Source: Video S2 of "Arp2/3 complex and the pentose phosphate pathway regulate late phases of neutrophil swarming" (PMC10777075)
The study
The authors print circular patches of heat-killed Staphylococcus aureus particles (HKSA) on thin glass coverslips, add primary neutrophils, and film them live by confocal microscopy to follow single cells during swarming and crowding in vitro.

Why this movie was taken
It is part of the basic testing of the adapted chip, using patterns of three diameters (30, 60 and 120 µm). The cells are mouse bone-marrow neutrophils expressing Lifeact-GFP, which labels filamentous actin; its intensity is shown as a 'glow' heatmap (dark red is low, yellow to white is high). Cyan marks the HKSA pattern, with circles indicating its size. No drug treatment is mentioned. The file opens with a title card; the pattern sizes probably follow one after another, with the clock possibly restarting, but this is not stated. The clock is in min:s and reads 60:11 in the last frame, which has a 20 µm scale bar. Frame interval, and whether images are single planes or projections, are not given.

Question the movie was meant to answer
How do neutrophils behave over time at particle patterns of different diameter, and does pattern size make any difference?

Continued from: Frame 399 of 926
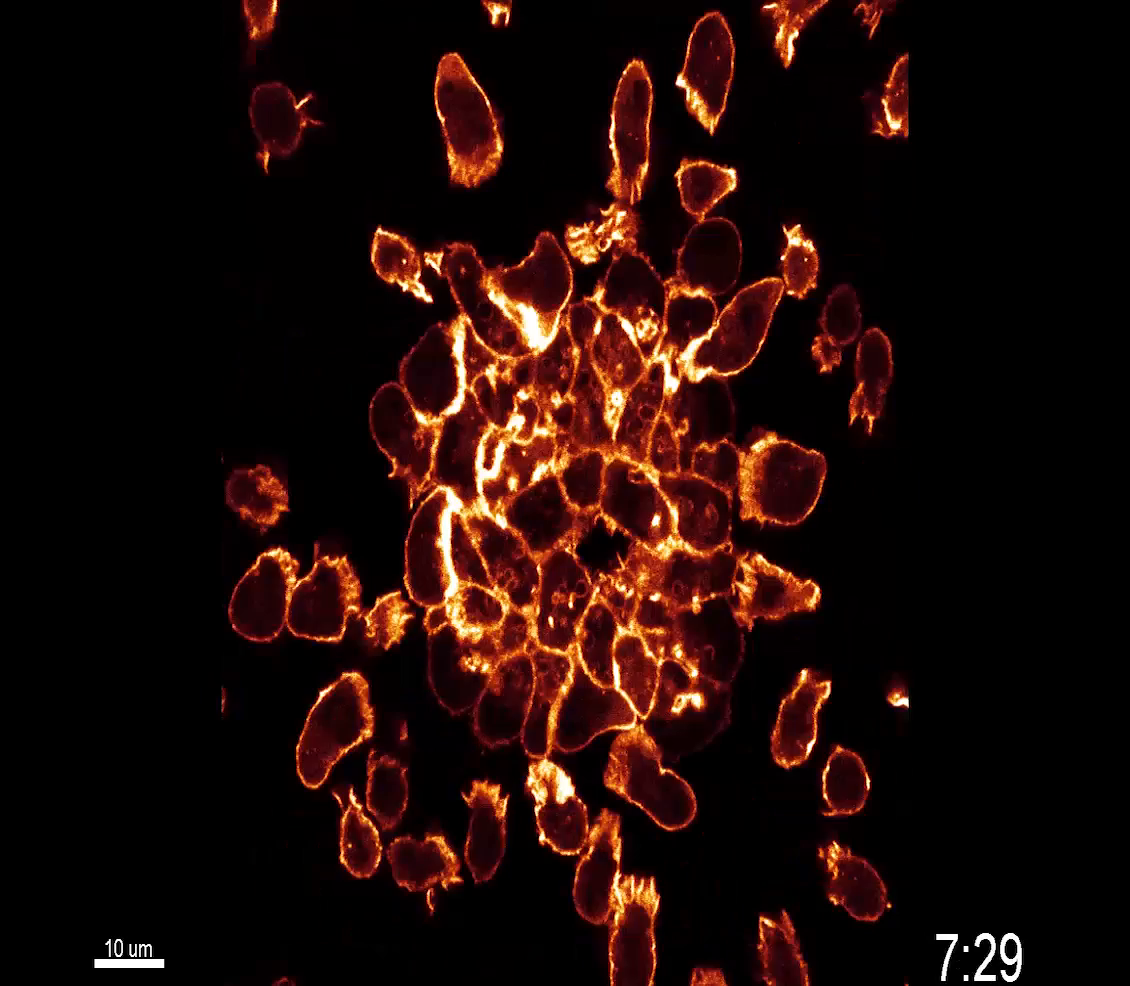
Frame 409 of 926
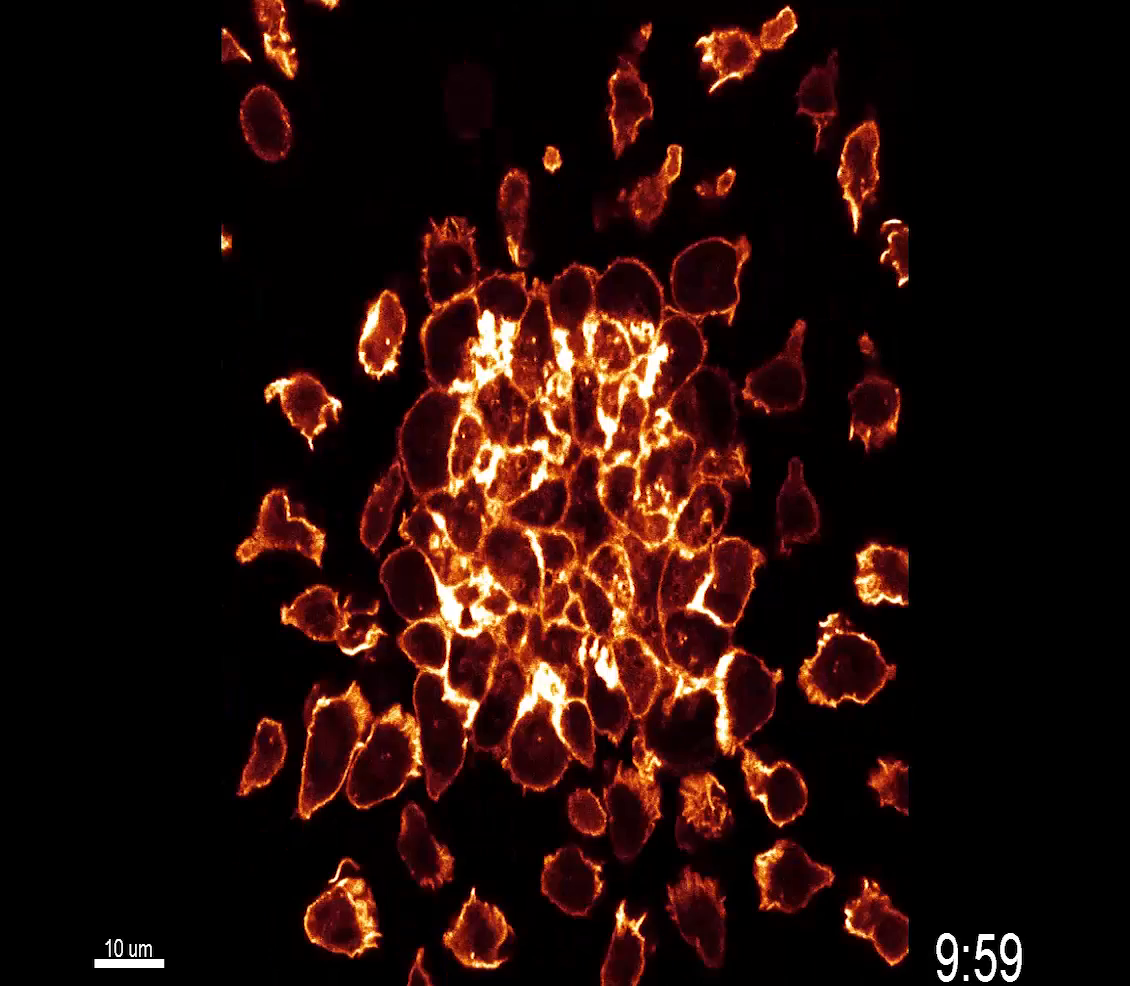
The neutrophils have closed the last bare patch: the slit at 7:29 was filled by 8:44, and cells now cover the centre without a gap. Newcomers keep wedging in, yet the cluster's outline has grown only modestly. Many inner cells show small profiles, so they are probably being squeezed, or becoming taller or layered.

F-actin is now brightest about one cell in from the edge, especially along the upper side, as patches at the inner ends of border cells whose outer cortices stay smooth and thin. Below, cells that met the pack at 7:29 had wedged in by 8:44 behind a bright arc and mesh, which had become separate wedges by 9:59. This strengthens the link between flares and inward-driving fronts, though phagocytosis could still contribute.

Many lower free cells still face the swarm, but others ruffle sideways or all around, and one upper border cell ruffles outward. Guidance may be weakening locally, perhaps through receptor desensitisation, but recruitment has not stopped.

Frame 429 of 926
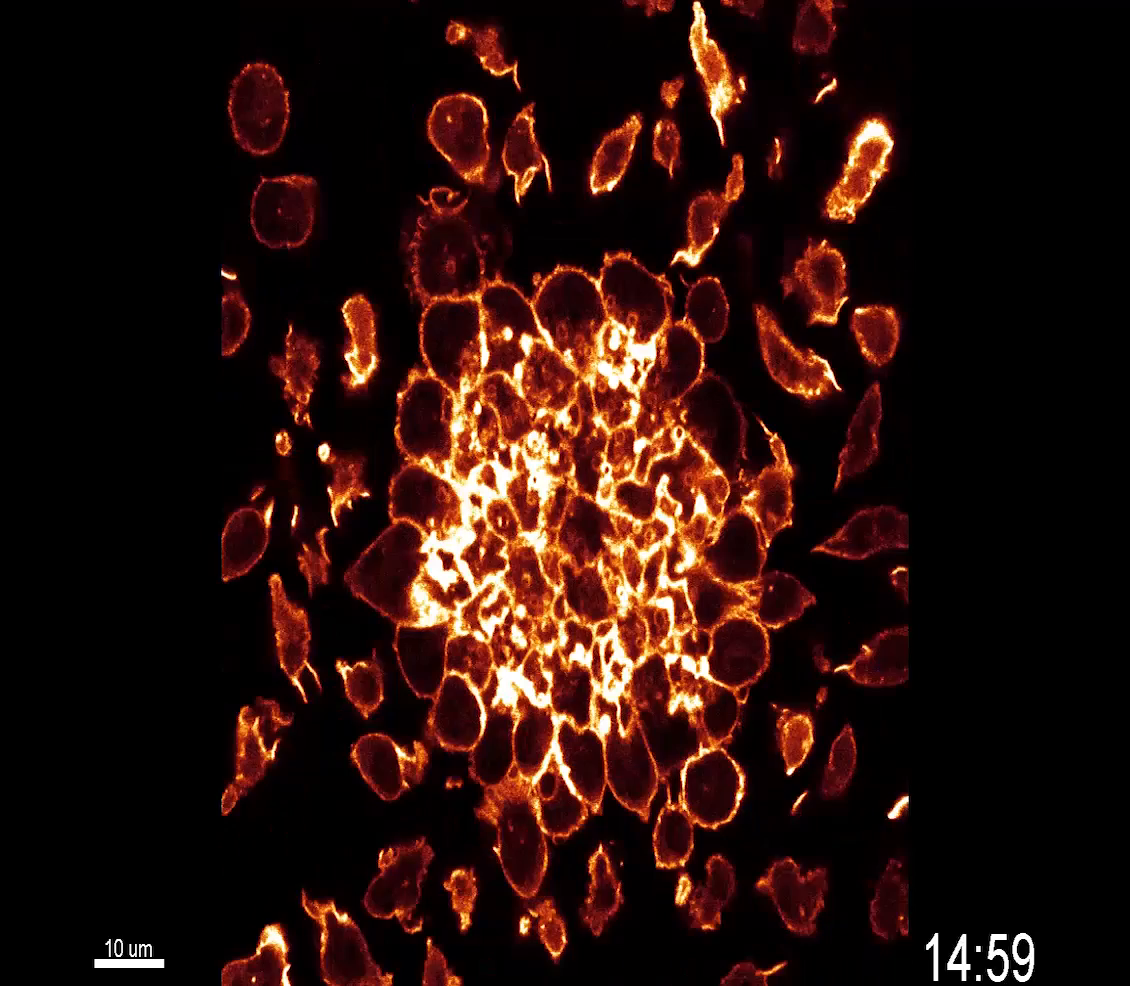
The swarm is sorting into a quiet rim and an actin-rich core. Border neutrophils are mostly large, smooth and thinly outlined, while inner cells show small, irregular profiles enmeshed in F-actin. The upper flares had faded by 11:14, and the left side then brightened and stayed bright. Between 13:44 and 14:59, F-actin seemed to spread across much of the core as patches and small rings. Free cells shrank in the same single step, so the section probably moved nearer the glass and much of this jump may be depth; in a companion 3D recording of this system the strongest F-actin and small rings lie close to the bacteria-coated surface. The core had nevertheless been bright since about 8:44, with no bare centre left to fill. Pressure from incoming cells, phagocytosis of the bacteria beneath, or both probably sustain it.

This qualifies my view of the flares as brief: individual patches turn over, but the core's response is longer-lasting.

Recruitment continues but expands the cluster little, mainly below. A few newcomers still press ruffled fronts inward, including one below with a broad fan. Many free cells are now thin or point elsewhere, so guidance seems less uniform, though receptor desensitisation remains a guess.

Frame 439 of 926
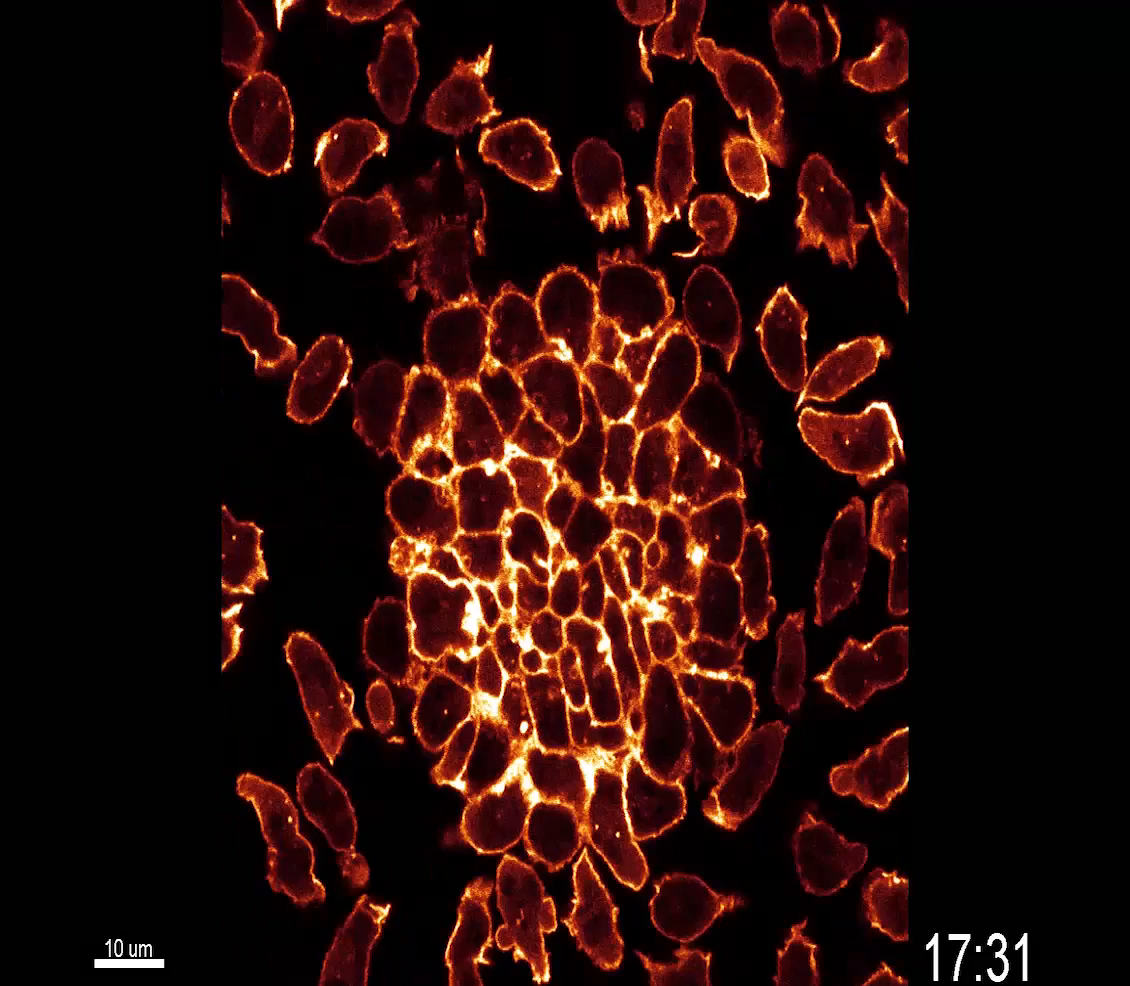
The packed neutrophils now show a tight mosaic in place of the bright core, but this probably reflects a higher optical section more than actin being taken down. Between 14:59 and 17:31 the mesh and most small rings gave way, stepwise, to thin cortices sharing straight borders. Over the same steps free cells beyond the swarm enlarged from roughly 45 to 65 µm² in outline and became smoother, as expected if the plane rose toward their middles. In a companion 3D recording of this system, bright F-actin and rings lie near the glass and give way to plain outlines a few micrometres higher. The mosaic therefore shows how the cells fit together above their bases: as narrow, partly brick-like core profiles tightly packed inside larger border cells. Whether the basal F-actin persists beneath them is not visible.

Bright F-actin remains mainly at cell junctions, in a few patches, and one cell in from the lower edge, where newcomers have packed in.

Several neutrophils above still point ruffled fronts at the swarm, while one to the right faces away, so attraction continues but is uneven. The outline barely grew.

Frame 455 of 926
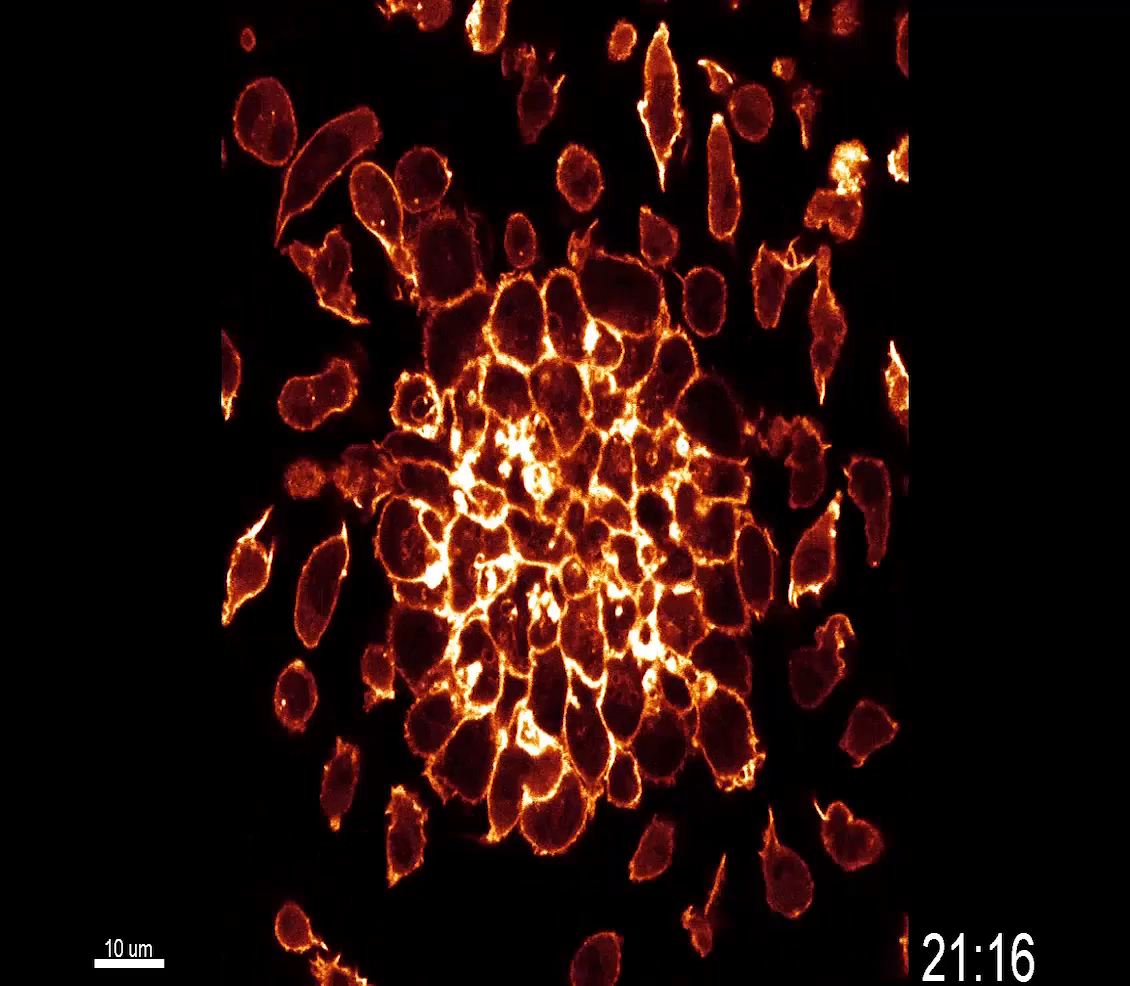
The neutrophil core shows thick F-actin again, probably because the section has moved back toward the cells' bases, where an actin-rich zone may have persisted throughout. Thin cortices lasted through 18:46. By 20:01 thick F-actin filled contacts in the left half, and by 21:16 it had broken into clumps and small rings across more of the core. Free-cell outlines shrank over the same steps, from roughly 64 to 50 µm², and when they were of intermediate size, at 16:14, core actin was about as strong as it is now. A continuous episode sampled at changing depth therefore fits as well as a new bout, although the left-sided onset suggests some local change.

The cluster barely grew, and fewer cells now crowd its lower edge, so the actin does not need a large influx. Cells already inside are probably squeezing past one another or engulfing bacteria. At 20:01 one lower cell was deeply indented by a neighbour's rounded lobe; that cup was gone by 21:16, which suits jostling better than completed engulfment. An upper-left border cell holds an actin ring, but its contents are unclear. Free cells now point in mixed directions, consistent with weakening guidance.

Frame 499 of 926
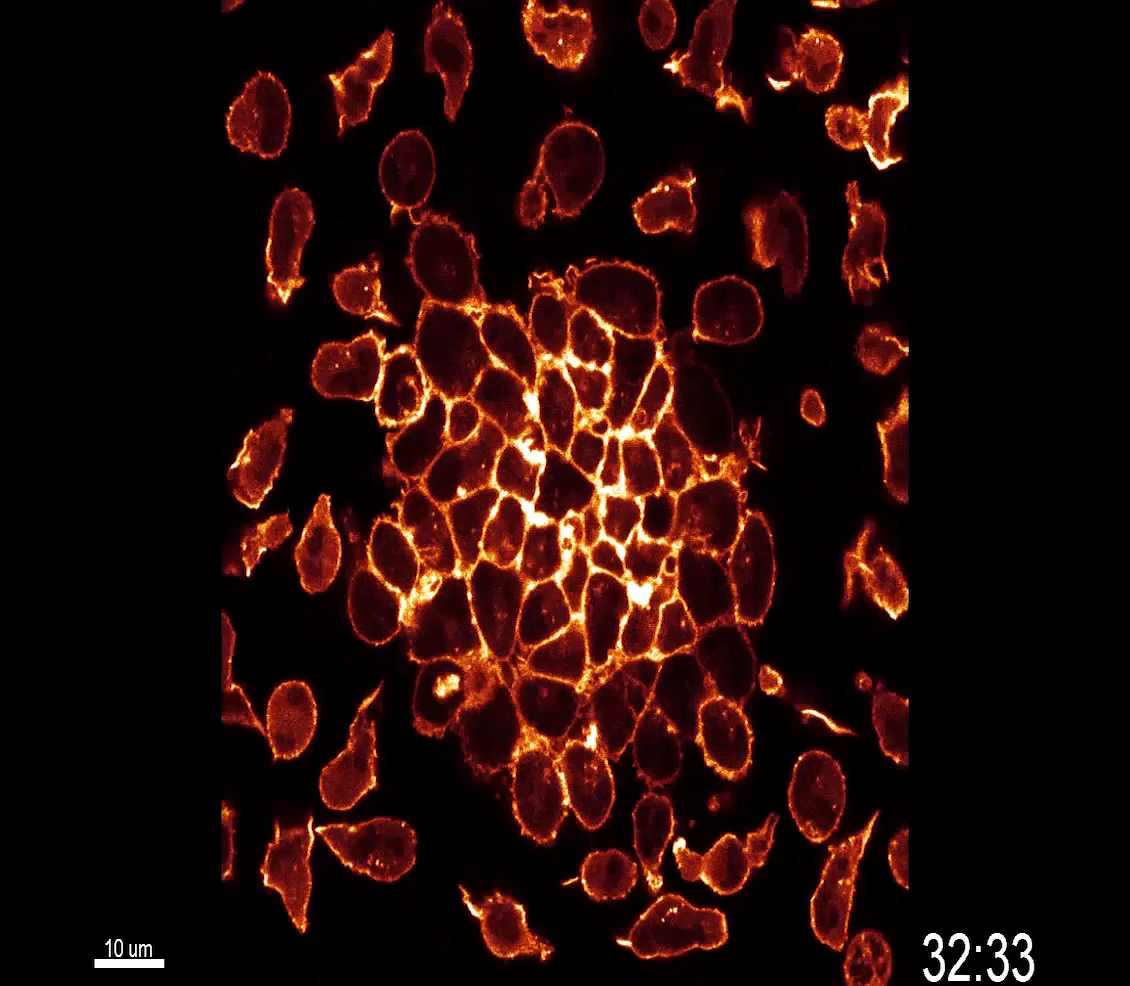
The core neutrophils kept their F-actin high until about 26:16, then took much of it down. Clumps and small rings had thinned by 28:46, and by 32:33 F-actin mainly outlined polygonal cells, with bright spots left at a few junctions. Depth does not account for this decline: at times when free cells have about the same outline size, bright F-actin covered about 11% of the core at 20:01 and at 25:01 but under 7% at 32:33. The fall in a swarm that barely grew suggests engulfment or rearrangement is subsiding, perhaps as accessible bacteria run out.

The upper-left border cell showed an actin ring repeatedly from 21:16 to about 30 min, dropping out in some views as the plane shifted and leaving only small arcs at 32:33. That is longer than a simple phagocytic cup would usually last; a persistent fold or enclosed body is possible. Several border cells stay large, smooth and dim almost in place, and a rounded neighbour has sat just outside since about 26:16. They have probably stopped crawling, though early swelling and death cannot be excluded. Free cells still ruffle in mixed directions, consistent with weak guidance.

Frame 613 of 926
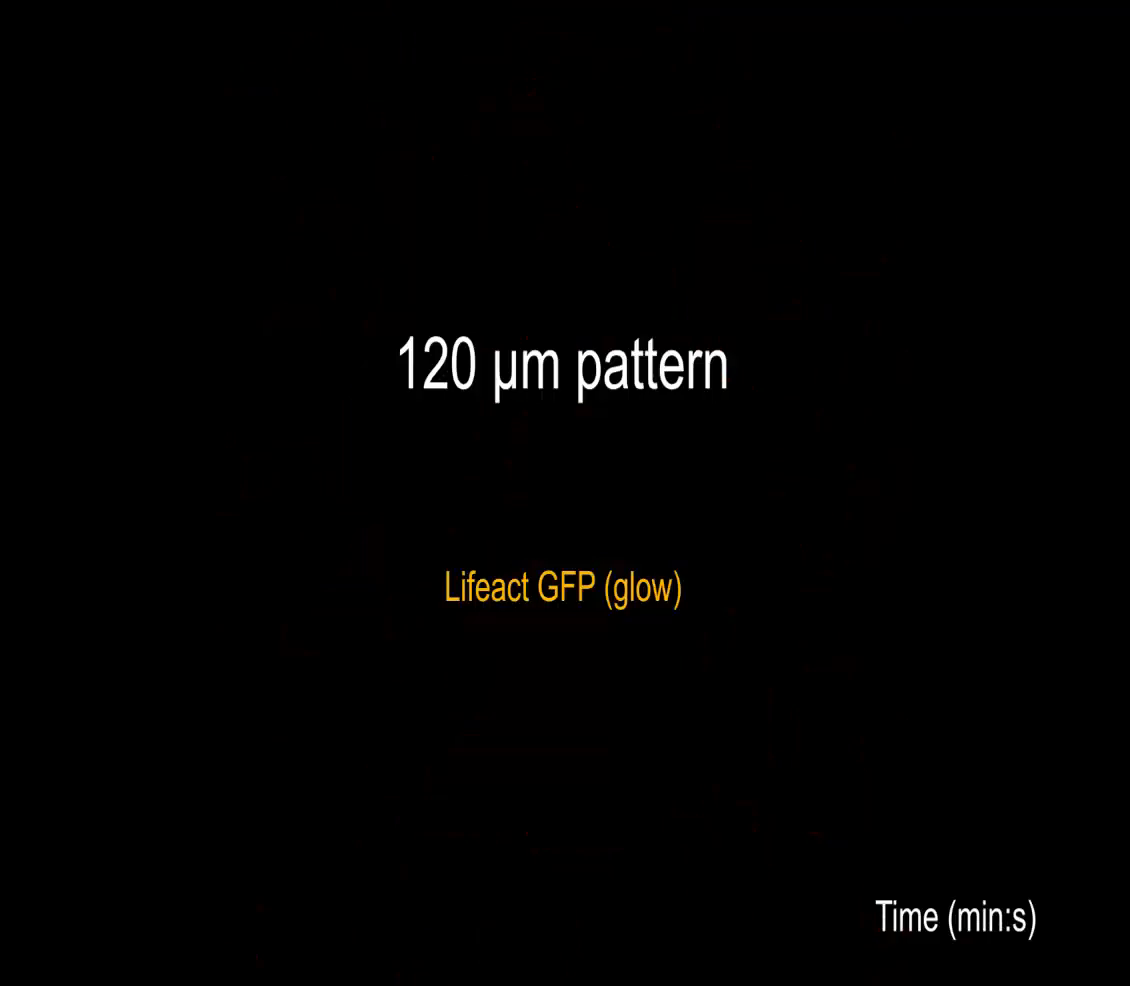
The neutrophils on the 60 µm disc have settled into a durable packed state. From 32:33 to 60:06 the outline widened only slightly, and F-actin stayed mainly at cell borders, with bright junctional patches shifting between sites but no new core-wide flare, even when free cells looked as small as they did during the earlier bright period. This suits engulfment or rearrangement winding down, though uptake remains unseen. Late on, many cells look rounder, with broader, fuzzy F-actin between them, perhaps from interlocked ruffles or cells at another height.

At the lower-left margin, a small actin-rimmed profile at 36:19 became a cell-like oval by 41:19 and persisted, so it is more probably a neighbour wedged in than a phagocytic cup. Large, dim border cells kept intact cortices, which argues against widespread lysis. Fewer free cells remain, and some are round.

The cluster reached roughly 60–70 profiles, against about 20 on 30 µm, so accumulation seems to scale with target area, although starting densities may differ. The 120 µm test comes next; no cells are visible yet.

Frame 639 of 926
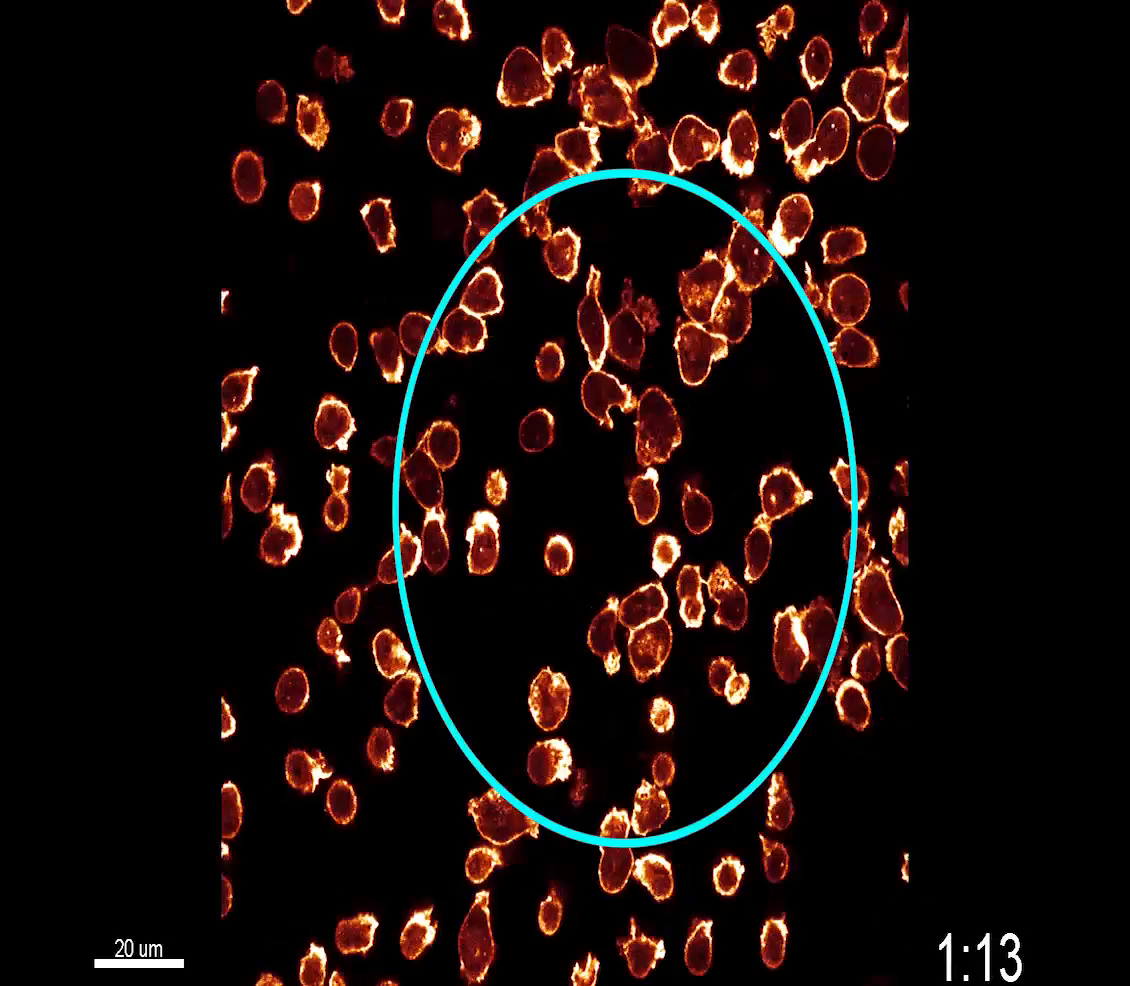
The neutrophils on the 120 µm disc are seeding it at many sites, not just closing in from the rim as on the 60 µm disc. About 30 already lie over the target at 0:00, mostly single, and roughly 45 by 1:13, gathered into pairs and small clusters with wide bare gaps between. Starting contact is again unknown. Some additions far from the border probably settled from above or came into focus, since crawling for a minute covers only a cell length or two.

Neutrophils above the disc turn actin-rich fronts down toward it; one at the upper-right border has moved in and presses its front against cells there. Elsewhere polarity is mixed. Attraction therefore operates, but several on-disc foci may be sending competing cues.

In the upper-right cluster, a neighbour joined as the intense F-actin contact thinned, repeating the brief flares seen before. A central cell curls an actin-rimmed notch beside a larger neighbour, perhaps a cup or just a fold; no uptake is visible.

